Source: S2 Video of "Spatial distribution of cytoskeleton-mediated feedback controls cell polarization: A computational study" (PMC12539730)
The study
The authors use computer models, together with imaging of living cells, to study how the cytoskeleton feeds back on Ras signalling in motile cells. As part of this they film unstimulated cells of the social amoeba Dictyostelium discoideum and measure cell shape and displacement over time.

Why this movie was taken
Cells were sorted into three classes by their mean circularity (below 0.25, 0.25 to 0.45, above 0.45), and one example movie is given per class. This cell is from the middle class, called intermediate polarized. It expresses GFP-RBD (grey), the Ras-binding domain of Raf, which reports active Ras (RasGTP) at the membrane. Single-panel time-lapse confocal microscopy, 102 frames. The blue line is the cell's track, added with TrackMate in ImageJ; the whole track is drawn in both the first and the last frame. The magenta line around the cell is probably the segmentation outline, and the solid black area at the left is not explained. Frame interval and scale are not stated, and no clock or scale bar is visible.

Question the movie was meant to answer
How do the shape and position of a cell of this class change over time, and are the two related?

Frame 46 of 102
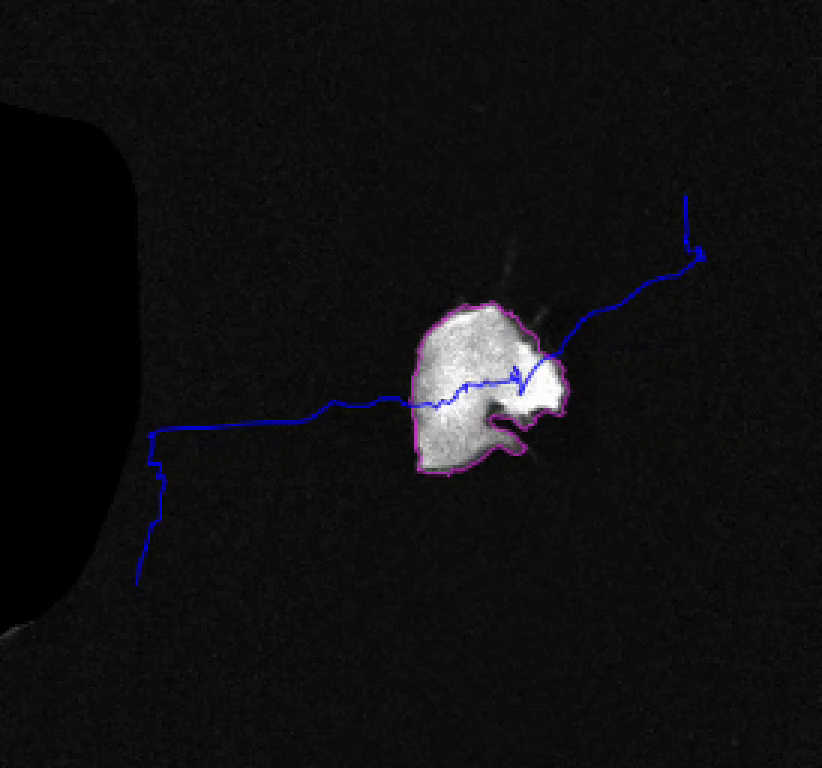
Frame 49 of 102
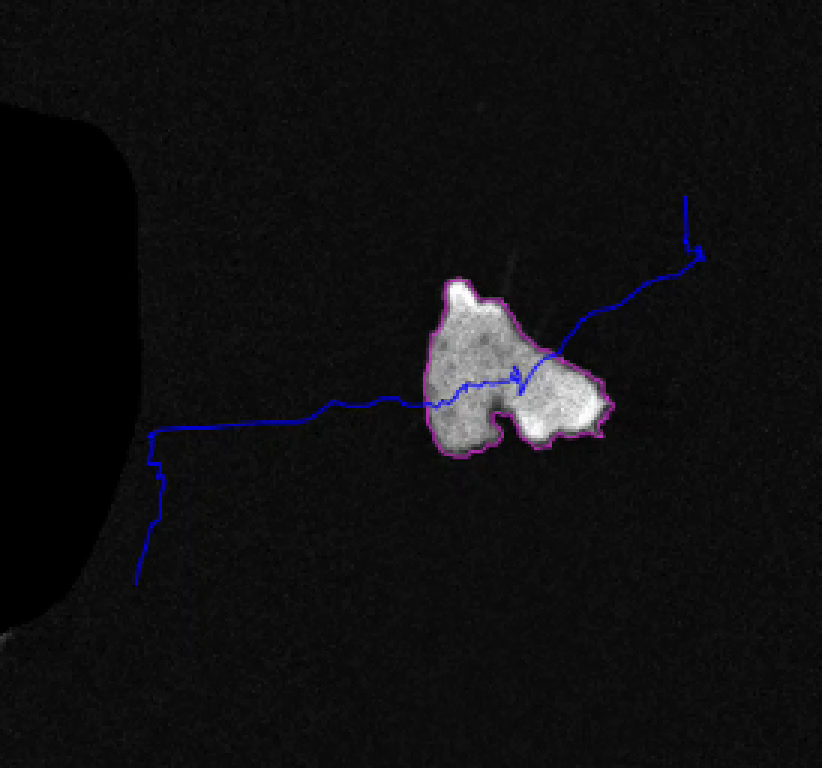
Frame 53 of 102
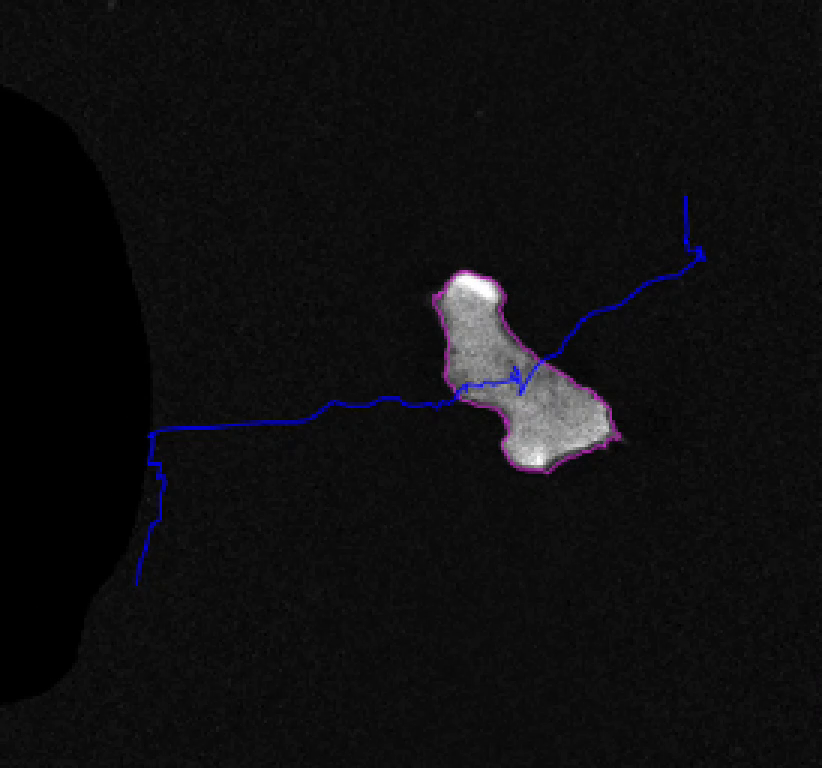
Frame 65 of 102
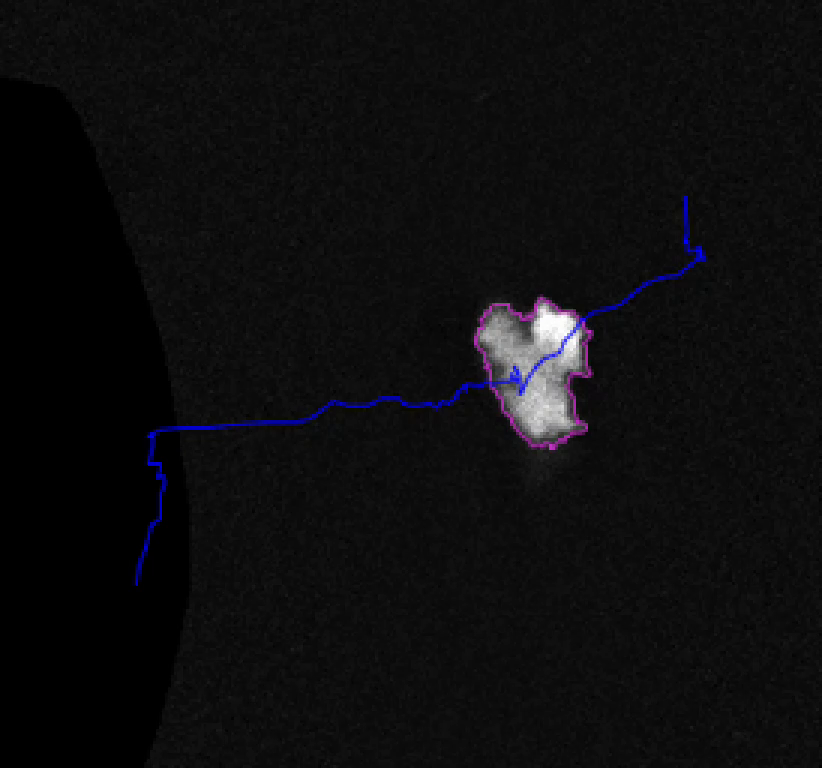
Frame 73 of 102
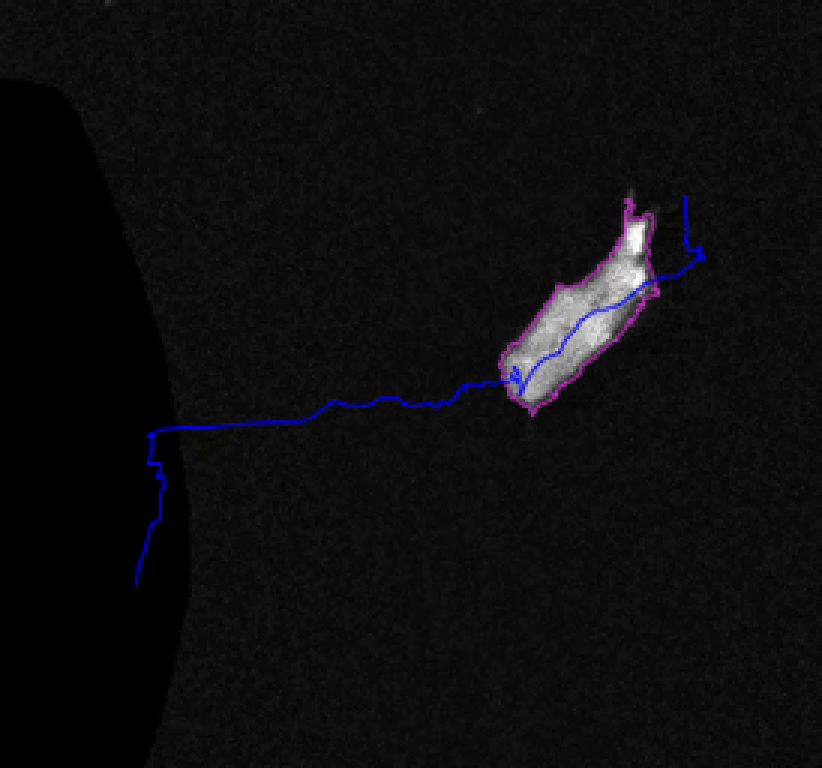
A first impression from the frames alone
Whole-cell lulls in Ras activity recur at roughly even spacing, together with footprint minima. Seen: edge-bound GFP-RBD nearly disappears from the whole visible outline at about frames 44, 58-62, 81-83 and 99-102. The in-focus footprint is small at 62, 83 and 102, and the cell is also compact around 41-44. The spacing is close to 20 frames each time. A strong new lobe follows each of the first three lulls (46, 65, 84). At 52-58 the patches at opposite ends of the bar fade within a few frames of each other. Known: local excitable patches can be coupled through global inhibition or tension, and Dictyostelium can change its distance from the surface periodically. Inference: a cell-wide slow variable, such as refractoriness, cortical tension, adhesion or a shared regulator, may gate the local patches, so the cell alternates between a spread, patch-rich state and a compact, quiet one. Four events in one cell cannot establish a period.

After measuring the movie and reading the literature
Ras patches often fade together in crawling amoebae
In one crawling amoeba, patches of active Ras at the visible edge fade together more often than independent patches would, sometimes as the visible cell area shrinks, but only two of the four reported lulls are quiet in the whole image slice, no regular beat passes a test, and a similar spread-and-shrink cycle is already known from an actin marker.

No test available here can show whether Ras was silent in the whole cell: the film is one focal plane. What follows concerns the visible edge.

An amoeba crawling without a cue pushes out lobes where Ras is active. The first reader saw the patches vanish everywhere about every 20 frames, with the cell small, and proposed a cell-wide gate.

The fading is real. Edge-bound GFP-RBD is almost absent at 37-44, 58-63 and 99-102, and for about one frame at 81, against 10-20% of the edge band at most frames in active periods. But only 2 of the 4 lulls are quiet across the slice; at 37-44 and 81-82 a patch remains inside the outline. During 58-64 a blurred glow lies beyond the outline, and slice signal is down about threefold since frame 47, so part of the cell had probably left the plane. That glow is low at 37-44 and 99-102.

The rhythm fails. Chosen lulls are 20 frames apart, yet autocorrelation there is near zero, peaks elsewhere do not exceed correlated noise, and a low at 69-72 was left out. Against me, the last three area spacings look unusually regular when picked afterwards (p 0.025), and area in one S3 sequence peaks at lag 31 (p 0.005).

Coordination is better supported. Summed edge activity varies more than independently shifted sectors in 3 of 4 sequences: the main cell, one of two in S3, and S1, whose signal is weak and spiky. Quiet frames are in excess in 3 of 4. Opposite sectors, a stricter test, are clearly correlated in 1 of 4. Edge activity and footprint correlate significantly in 2 of 4, both S3; the main cell shows only a trend (p 0.06-0.09) and S1 is negative.

Matching Fig 3B to the frames gives about 4.8 s per frame (inferred), so lulls lie about 96 s apart. Amoeboid cells are already known to change area about twofold with a pseudo-period near 2 min, with an actin marker following the cycle (PMC8666840); slower shape oscillations are known too (PMC2581918). What would be new is only the pooling of Ras itself. The source text I read describes stops and perpendicular shapes, not lulls; its S1 Fig kymograph probably plots the edge signal but was not available.

My reading, inferred: a familiar spread-and-contract cycle seen with a Ras reporter, partly shaped by focus. The cause of the coordination, and any shared gate, is untested. Fast volumes with RBD and an actin marker in many cells would decide it.

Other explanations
(1) Focal plane: patches leave the slice as the cell rounds or lifts. For: inner patches in 36-44 and 80-82; glow outside the outline at 58-64; halo 0.013 at 58-63 and 0.019 at 80-83 vs about -0.005 in active periods; halo is negatively related to edge activity in 3 of 4 sequences (r -0.37 to -0.46); lower edge sharpness in lulls, though confounded; slice signal falls about 3-fold from 47 to 60 and 2.4-fold from 91 to 102. Against: halo is low at 37-44 (0.002) and 99-102 (0.003). It could produce both the synchrony and the footprint link. About 0.5 as main cause of at least one lull (not exclusive); a volume test cannot be run.
(2) Independent patches coinciding by chance: disfavoured by pooled variance in 3 of 4 sequences, but sectors are fixed in image angle, so turning and shape change can correlate them, and opposite sectors are clearly correlated in only 1 of 4 sequences (S3 first, p<0.001). About 0.2.
(3) Whole-cell oscillator near 100 s: no significant peak near lag 20 in any of 4 sequences; the post hoc spacing test (p 0.025) speaks for it. About 0.07. The lag-31 area peak in the second S3 sequence (p 0.005) leaves a slower cycle possible in that cell.
(4) Bleaching or display scaling: index is normalised to each frame's median and recovers after each lull. <0.05.
(5) Half-cycles of the 2.5-3.5 min shape oscillation (PMC2581918): orientation autocorrelation -0.46 at lag 16, +0.26 at lag 32 (about 77 and 154 s), not tested against noise. Compatible with the best explanation.

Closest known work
Nearest: PMC8666840 (opened). Same: amoeboid Dictyostelium, about twofold cyclic area change, pseudo-period 2.0 min (1.5/3.8), front marker LimE-GFP quasi-periodic and correlated with area. Different: actin, not RBD; basal area and traction. Left as new: only that edge Ras-GTP may be pooled across the cell in such cycles, with lulls near zero at the visible edge.
PMC2581918 (opened): shape oscillation with re-extension at an angle to the long axis, 2.5-3.5 min; no Ras in the passages read.
PMC3127810 (opened): RasGTP patches appear, vanish and reappear and drive protrusions; model has a global coupling term; no whole-cell lulls in the passages read.
PMC7465517 (opened): briefly starved cells keep 3-4 Ras patches, about 24 s each, replaced as they vanish. This differs from near-zero lulls.
PMC3310873 (opened): pseudopod model with global inhibition while one is active.
PMC3547869 (opened): substrate distance oscillates with a 6 min period in starving populations.
PMC6432713 (abstract in search only): local Ras excitability without stimulus.

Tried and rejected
Even 20-frame period: rejected, with the post hoc spacing p 0.025 reported against me. Four equal lulls: rejected, 2 of 4 keep an inner patch. Boundary sharpness as a focus test: dropped, since it rises with patches (r 0.74-0.76). Second half of S1 (frames 70-138) is a raw version of the same two cells, not a repeat; only one of those cells was measured. S3 from frame 103 looks like a different cell, not labelled in the legend. S3 has frame-to-frame jumps at 6-7, 36-37 and 73-75 that add noise to its area trace. Corrected from my first draft: S1 does show excess pooled variance (1.6x, p 0.001), which I had left out. P values are not corrected for the number of tests. Needed but not possible here: fast volumes or TIRF, RBD with an actin marker, known frame interval, many cells.

